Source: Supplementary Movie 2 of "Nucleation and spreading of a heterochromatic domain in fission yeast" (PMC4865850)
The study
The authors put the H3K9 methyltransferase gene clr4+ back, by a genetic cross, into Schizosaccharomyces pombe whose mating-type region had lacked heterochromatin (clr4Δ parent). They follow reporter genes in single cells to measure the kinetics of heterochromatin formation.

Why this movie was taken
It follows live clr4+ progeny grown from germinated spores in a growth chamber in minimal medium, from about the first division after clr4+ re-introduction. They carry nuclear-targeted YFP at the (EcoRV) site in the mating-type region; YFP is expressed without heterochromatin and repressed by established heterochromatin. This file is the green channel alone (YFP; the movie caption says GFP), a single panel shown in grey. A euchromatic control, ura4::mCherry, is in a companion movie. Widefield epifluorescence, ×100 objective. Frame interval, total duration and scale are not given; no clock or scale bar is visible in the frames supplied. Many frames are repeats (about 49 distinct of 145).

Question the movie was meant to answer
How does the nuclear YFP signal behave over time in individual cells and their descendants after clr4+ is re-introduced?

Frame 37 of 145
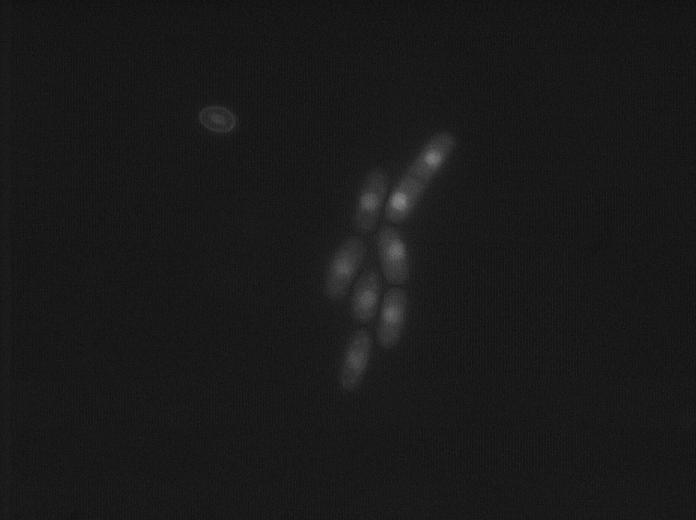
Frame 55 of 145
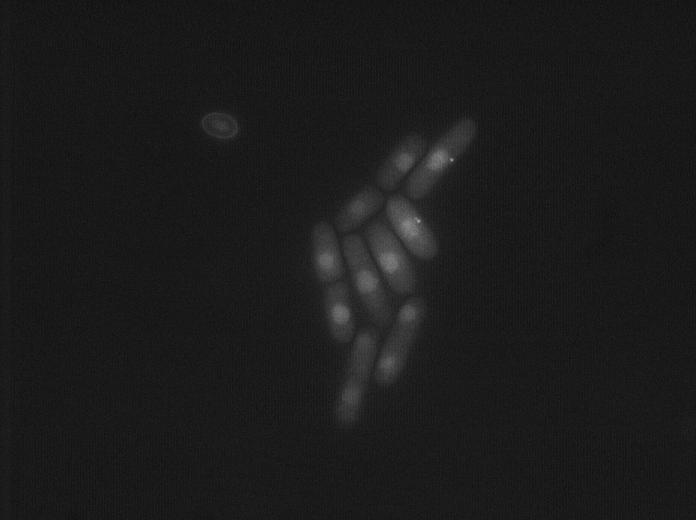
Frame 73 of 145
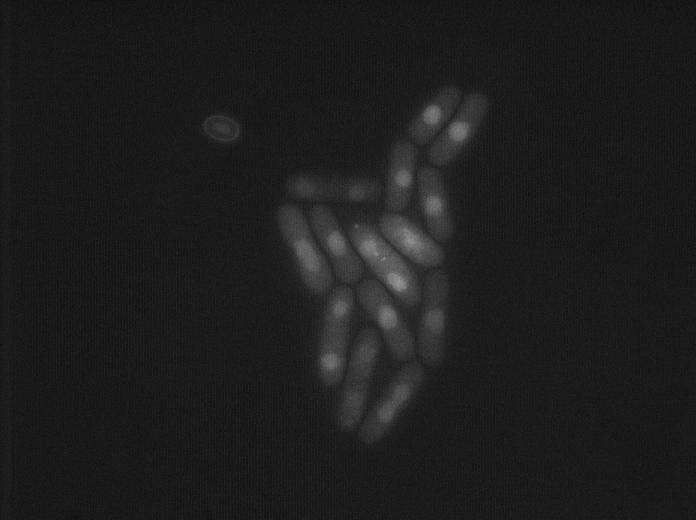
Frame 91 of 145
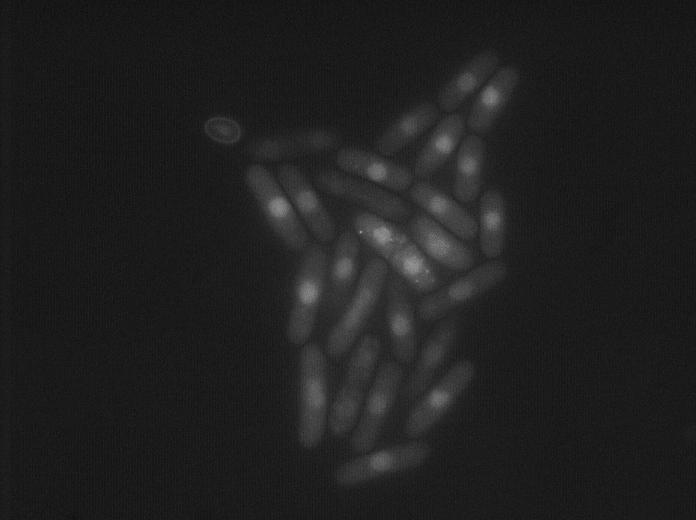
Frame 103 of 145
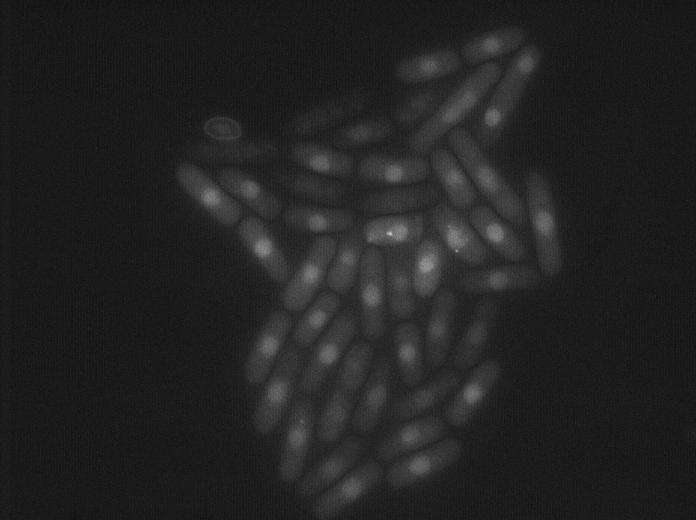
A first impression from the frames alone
An unusually high share of the early colony has stalled or slowed cell cycles. Seen: the bottom cell becomes binucleate by 55 and does not divide afterwards. The granular inner cell is binucleate by 70 and separates only around 99-103. Its bright neighbour still shows one nucleus at frames 91-99, while most other contemporaries have divided repeatedly. The stalled cells come from both founder branches, so one bad mitosis does not explain all of them. Inference: possible causes are inherited chromosome damage or aneuploidy, centromere trouble while heterochromatin is rebuilt throughout the genome after clr4 loss, phototoxicity, or minimal-medium stress. Established: Clr4-dependent heterochromatin supports centromere cohesion and accurate segregation, which makes a link worth testing. None of it is shown here.

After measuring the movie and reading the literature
Three of eight early yeast cells stall
In the single yeast microcolony filmed, three of the eight cells present early on stall (one never divides, one stays joined after its nucleus divides, one separates late into two halves that go no further); the cause was not tested and there is no control colony, and ordinary early cell death is the likeliest reading.

What the claim most needs cannot be run: there is one colony, with no control cross, chromosome marker or unilluminated field. The other two movies are its other channels. So "unusually high" and every cause remain untested; the stalling itself is seen.

A germinated spore given clr4+ back by a cross founds the colony. By frames 37-40 there are eight cells, four from each founder. Five reach their next nuclear division 7-11 images after birth. Three of eight do not continue normally.

The first, in the top founder's branch, keeps one nucleus for at least 29 images and does not lengthen, while its sister grows from 67 to 101 px in five images and divides. The second, its cousin, divides its nucleus at 12 images, takes about ten more to separate, and shows no further nuclear division; one half flares in both channels. The third, from the bottom founder, completes nuclear division on time, stops lengthening, and remains one two-lobed, granular unit to the end. Red images confirm all three.

Three points narrow this. Only one of eight never divides its nucleus. The other two divide theirs at or near normal times, and the separated halves are followed for only about one cycle. Two of the three are cousins, so two founding events suffice.

In the uninucleate cell, control mCherry falls from 94 to 35 while the colony median stays near 72 and its YFP stays high. The other two dim by eye only. For that one cell, reporter levels should not be read as chromatin state. Whether the authors counted it is unknown.

Stochastic death of wild-type fission yeast includes short and long arrested cells, relatives dying together and divisions after onset, and fits best. Against it, published rates of 0.5-2% per generation make this count surprising, and mCherry rises there rather than falls. Inherited aneuploidy (clr4 mutants have lagging chromosomes) and light or germination stress are real rivals. Silencing of the selectable ura4+ is unlikely, and stalled cells include YFP-ON ones.

Figure 3b shows these cells without comment, and the passages read do not mention them; Supplementary Figures 10-11 were not read. The finding is real but known in kind: a caution about this movie and a lead for a controlled count, not evidence that regaining heterochromatin harms division.

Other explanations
1. Chromosome damage or aneuploidy inherited from the clr4-delta parent or the cross (about 22%). FOR: clr4 mutants have many lagging, merotelic chromosomes (PMC1931489); mis-segregation is raised before death in wild type; two founder lineages are affected. AGAINST: no lagging nuclear mass is seen in the parental divisions, but the nuclear reporter cannot show single chromosomes; all cells carry clr4+; wild type dies this way too.

2. Phototoxicity or germination stress as main cause (about 18%). FOR: 500 ms YFP plus 150 ms mCherry per time point; light dose slows yeast growth; bright two-channel dots appear by T1b at 55 and T2a at 58. AGAINST: a dot also appears by T1a at 55, which divides normally; five of eight cells under the same light divide and the colony fills the field. Fluorescence imaging changed the death rate by only about 20% in PMC5478097.

3. Toxic heterochromatin rebuilding (about 5%). AGAINST: stalled cells include YFP-ON (T1b, T2a) and YFP-dim (B2b), so stall does not track this reporter. Other loci are untested.

4. Nutritional failure from silenced ura4+ or a lost selected marker (about 3%). AGAINST: ura4+ expression at this site is Clr4-independent; T1b and T2a are YFP-ON; many silenced cells divide.

5. Tracking or focus artefact (about 2%). AGAINST: two channels agree.

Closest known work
Nearest: PMC5478097 (Nakaoka & Wakamoto 2017, opened by passages). Same: swollen, hyperelongated or shrunken dying cells, synchronous death of relatives among healthy neighbours, divisions after onset. Different: mCherry rises radically there, while T1b's falls and one T2a half flares late; wild-type strains; about 1% per generation.

PMC5332158 (Spivey 2017, opened by passages). Same: stochastic death, 72% short and 28% long, with raised rDNA and chromosome mis-segregation. Different: wild type, old-pole lineages.

PMC1931489 (Gregan 2007, opened by passages): clr4 mutants have frequent lagging chromosomes; a steady mutant, not re-introduction.

PMC7718758 (Schmidt 2020, opened by passages): light dose reduces yeast growth; no stalled-cell comparison.

PMC4502379 (not opened; abstract start): unchecked heterochromatin spread is toxic; different strain and cause.

Left as new: only that 3 of 8 cells in this one clr4+ re-introduction colony stall, and that one of them loses the euchromatic control mCherry while keeping YFP.

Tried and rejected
Automatic segmentation split or merged cells. Automatic axis length hit its limit and missed known growth; replaced by hand-placed ends with half-edge refinement, which does detect growth in T1a, T2b and B2a. The automatic nuclear count overcounts (6 peaks where 2 cells are present), so no growth rate or colony total is quoted. The dim-nucleus census was swamped by background peaks. A look at one late region (lower right) found defocused or overlapping cells and no clear fourth stalled lineage; the rest of the late colony was not tracked, so stall frequency after the eight-cell stage is unknown. The ura4 silencing explanation is disfavoured by strain details.

